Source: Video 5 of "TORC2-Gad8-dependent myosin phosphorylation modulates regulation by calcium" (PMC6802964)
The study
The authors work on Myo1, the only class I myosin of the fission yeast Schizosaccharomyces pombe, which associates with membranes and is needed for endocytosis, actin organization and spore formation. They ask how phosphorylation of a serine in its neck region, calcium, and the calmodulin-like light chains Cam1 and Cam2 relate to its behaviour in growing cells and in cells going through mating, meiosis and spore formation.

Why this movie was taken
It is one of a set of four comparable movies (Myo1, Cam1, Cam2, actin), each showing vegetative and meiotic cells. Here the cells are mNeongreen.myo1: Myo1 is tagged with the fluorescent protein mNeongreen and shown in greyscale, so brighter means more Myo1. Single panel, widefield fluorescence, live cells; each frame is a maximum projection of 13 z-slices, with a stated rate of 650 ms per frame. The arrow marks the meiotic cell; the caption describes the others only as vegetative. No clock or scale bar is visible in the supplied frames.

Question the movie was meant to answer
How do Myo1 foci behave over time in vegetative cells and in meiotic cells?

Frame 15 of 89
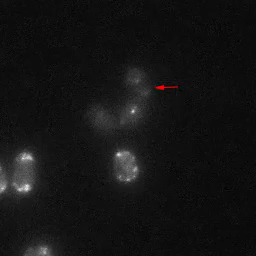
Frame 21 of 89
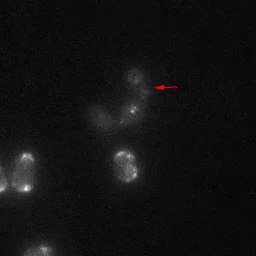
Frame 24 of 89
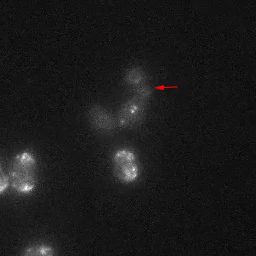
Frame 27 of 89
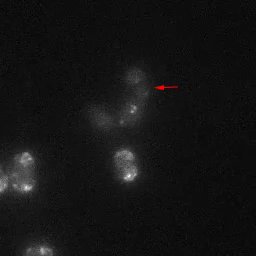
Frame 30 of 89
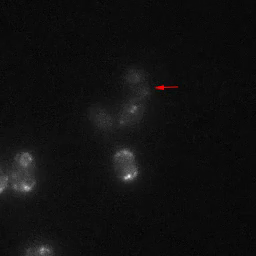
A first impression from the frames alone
Meiotic foci load Myo1 slowly, so the extra lifetime may lie largely in assembly rather than only in delayed release. Frames: the dim-body focus strengthens over about 60-84, the far-lobe focus over about 33-52 before falling from about 57 to 69, and the second main-site spot over about 15-39. Vegetative side foci go from faint to peak in about two or three stacks (36-42 and 69-75). The notes describe longer lifetimes but do not separate the phases. Inference: slow loading could reflect a small Myo1 pool, weak Arp2/3 activation, slow actin growth, or a structure that is not an endocytic patch. A smaller pool alone would lower the peak but need not slow the time course.

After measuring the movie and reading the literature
Meiotic myosin spots build and fade slowly
In one filmed spore-forming yeast cell and a dim neighbour, spots of the motor protein Myo1 built up about two to four times more slowly than isolated spots in the growing cells beside them, and a companion actin movie shows slow build-up and equally slow fading.

What could not be tested comes first: no movie shows Myo1 and actin in the same meiotic focus, there is one Myo1 field, and no mutant asci were filmed. The cause is therefore untested.

Growing fission yeast load Myo1 into an endocytic patch in a few seconds, hold it, and release it; the source paper measures these phases in vegetative cells only. For meiotic cells it reports longer lifetimes, attributed to a stalled motor. The first reader suggested that slow assembly is the larger part.

The movie rescales each of its 30 distinct stacks for display. All cells share the scaling, so I removed it; two references agree. The slow build-up remains: the far-lobe focus climbs for seven stacks, the dim-body focus for ten, the second near-lobe spot for thirteen. All 7 measurable meiotic rises exceed the vegetative median and 6 of 7 its upper quartile (medians 4.2 versus 1.64 stacks, p = 0.011). Dimming vegetative cells does not reproduce this.

Several results limit it. Six of 32 vegetative rises are as long as the meiotic median, and against the nearest vegetative cell alone the difference is not significant (p = 0.13). The long vegetative rises vanish when crowded foci are excluded (11 isolated rises, none above 2.9, p = 0.0003), but that filter was chosen afterwards. Myo1 release is not clearly slower against all vegetative foci (p = 0.15), though it is against isolated ones (p = 0.006).

The actin movie settles the balance for one ascus. Of 225 complete events, 222 rise and 223 fall more slowly than the vegetative upper quartile, in all four spores; yet only 90 rise longer than they fall. In Myo1, by contrast, all 5 complete events rise longer than they fall. So slow assembly is real, but "largely assembly" holds at most for Myo1. Cam1 slows in both phases; Cam2 is too sparse.

The nearest precedent is the vegetative myo1 motor mutant, whose patches reach normal peak but assemble and disassemble slowly and often fail to internalize (PMC4527290). What is new is that stretching in wild-type spore-forming cells. A weaker Myo1 contribution to actin building is one inference; low nutrients, less Arp2/3 activation, a small protein pool or a spore-membrane structure remain possible.

Other caveats: the dim body is not marked by the arrow; the Video 5 clock is uncertain; the cited lifetime table is absent from the supplied file. The decisive test is two-colour Myo1 and fimbrin imaging in asci, with rise and fall fitted per focus in wild type, cam2-deleted and S742A cells.

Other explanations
1) Display scaling: about 2%; two gain references agree.
2) Normal rise then plateau with only delayed release: about 8%; the 7 Myo1 rises and the actin rises are slow. For it: release is also slowed, and the top is somewhat longer (2.6 vs 1.6).
3) Focus or z drift: about 7%; lobe height is unknown, but the projection covers 13 planes, changes are asynchronous within one cell, and slow rises recur in Video 8.
4) Smaller Myo1 pool alone: about 8%; the meiotic cell is dimmer and four of nine tracked foci have low peaks (18-35), but the main foci reach 55-86 (vegetative isolated 59-122) at lower slope.
5) Summed overlapping events: about 10%; the near lobe has two spots about 4 px apart; far-lobe and dim-body foci look single.
6) Vegetative comparison biased short by moving or broken tracks: affects the size of the actin ratio; a larger linking radius and isolated foci do not remove it. Isolated Myo1 foci could also be selected short.
Rivals may coexist.

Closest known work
PMC4527290 (nearest; opened): vegetative fission yeast myo1 motor mutants. Same: patches last 12-20 s longer, with 6-8 s longer assembly and 6-12 s longer disassembly, similar peak, and only half internalize. Different: mutant, vegetative, fimbrin marker, and the mutant Myo1 is absent from patches whereas here wild-type Myo1 is present. Left as new: the two-phase stretching in wild-type spore-forming cells, seen on Myo1, Cam1 and actin.
PMC6802964 (source, opened): same cells and movies; reports longer lifetime, does not separate meiotic rise from fall.
PMC9045820 (opened at passages): osmotic shock alters fimbrin assembly and disassembly (about 15% faster in one case); not meiosis.
PMC6684269, PMC6908435, PMC6977972: abstracts in search results only (budding yeast myosin-I dose and actin growth; vegetative endocytic kinetics).
Seven searches returned no measurement of meiotic patch phases; the search covers openly licensed titles and abstracts only.

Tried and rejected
Aperture photometry of the second near-lobe spot jumped to its neighbour; replaced by a two-Gaussian fit. Video 2 with my own tracker gave rise 3.3 s and fall 5.8 s with very broad spread (32 sites); not used. Cam2 falls (n=2) are too few. Video 8 autocorrelation (0.63 vs 0.14 at lag 4) shows slowing but not which phase. Absolute times for Video 5 not claimed. Results against the reading: Myo1 fall p=0.15; nearest vegetative cell alone p=0.13 for rise; 6 of 32 vegetative rises as long as the meiotic median; bright vegetative tracks include six rises of 5-15 stacks, absent among isolated foci and probably merged; actin falls longer than it rises in 135 of 225.

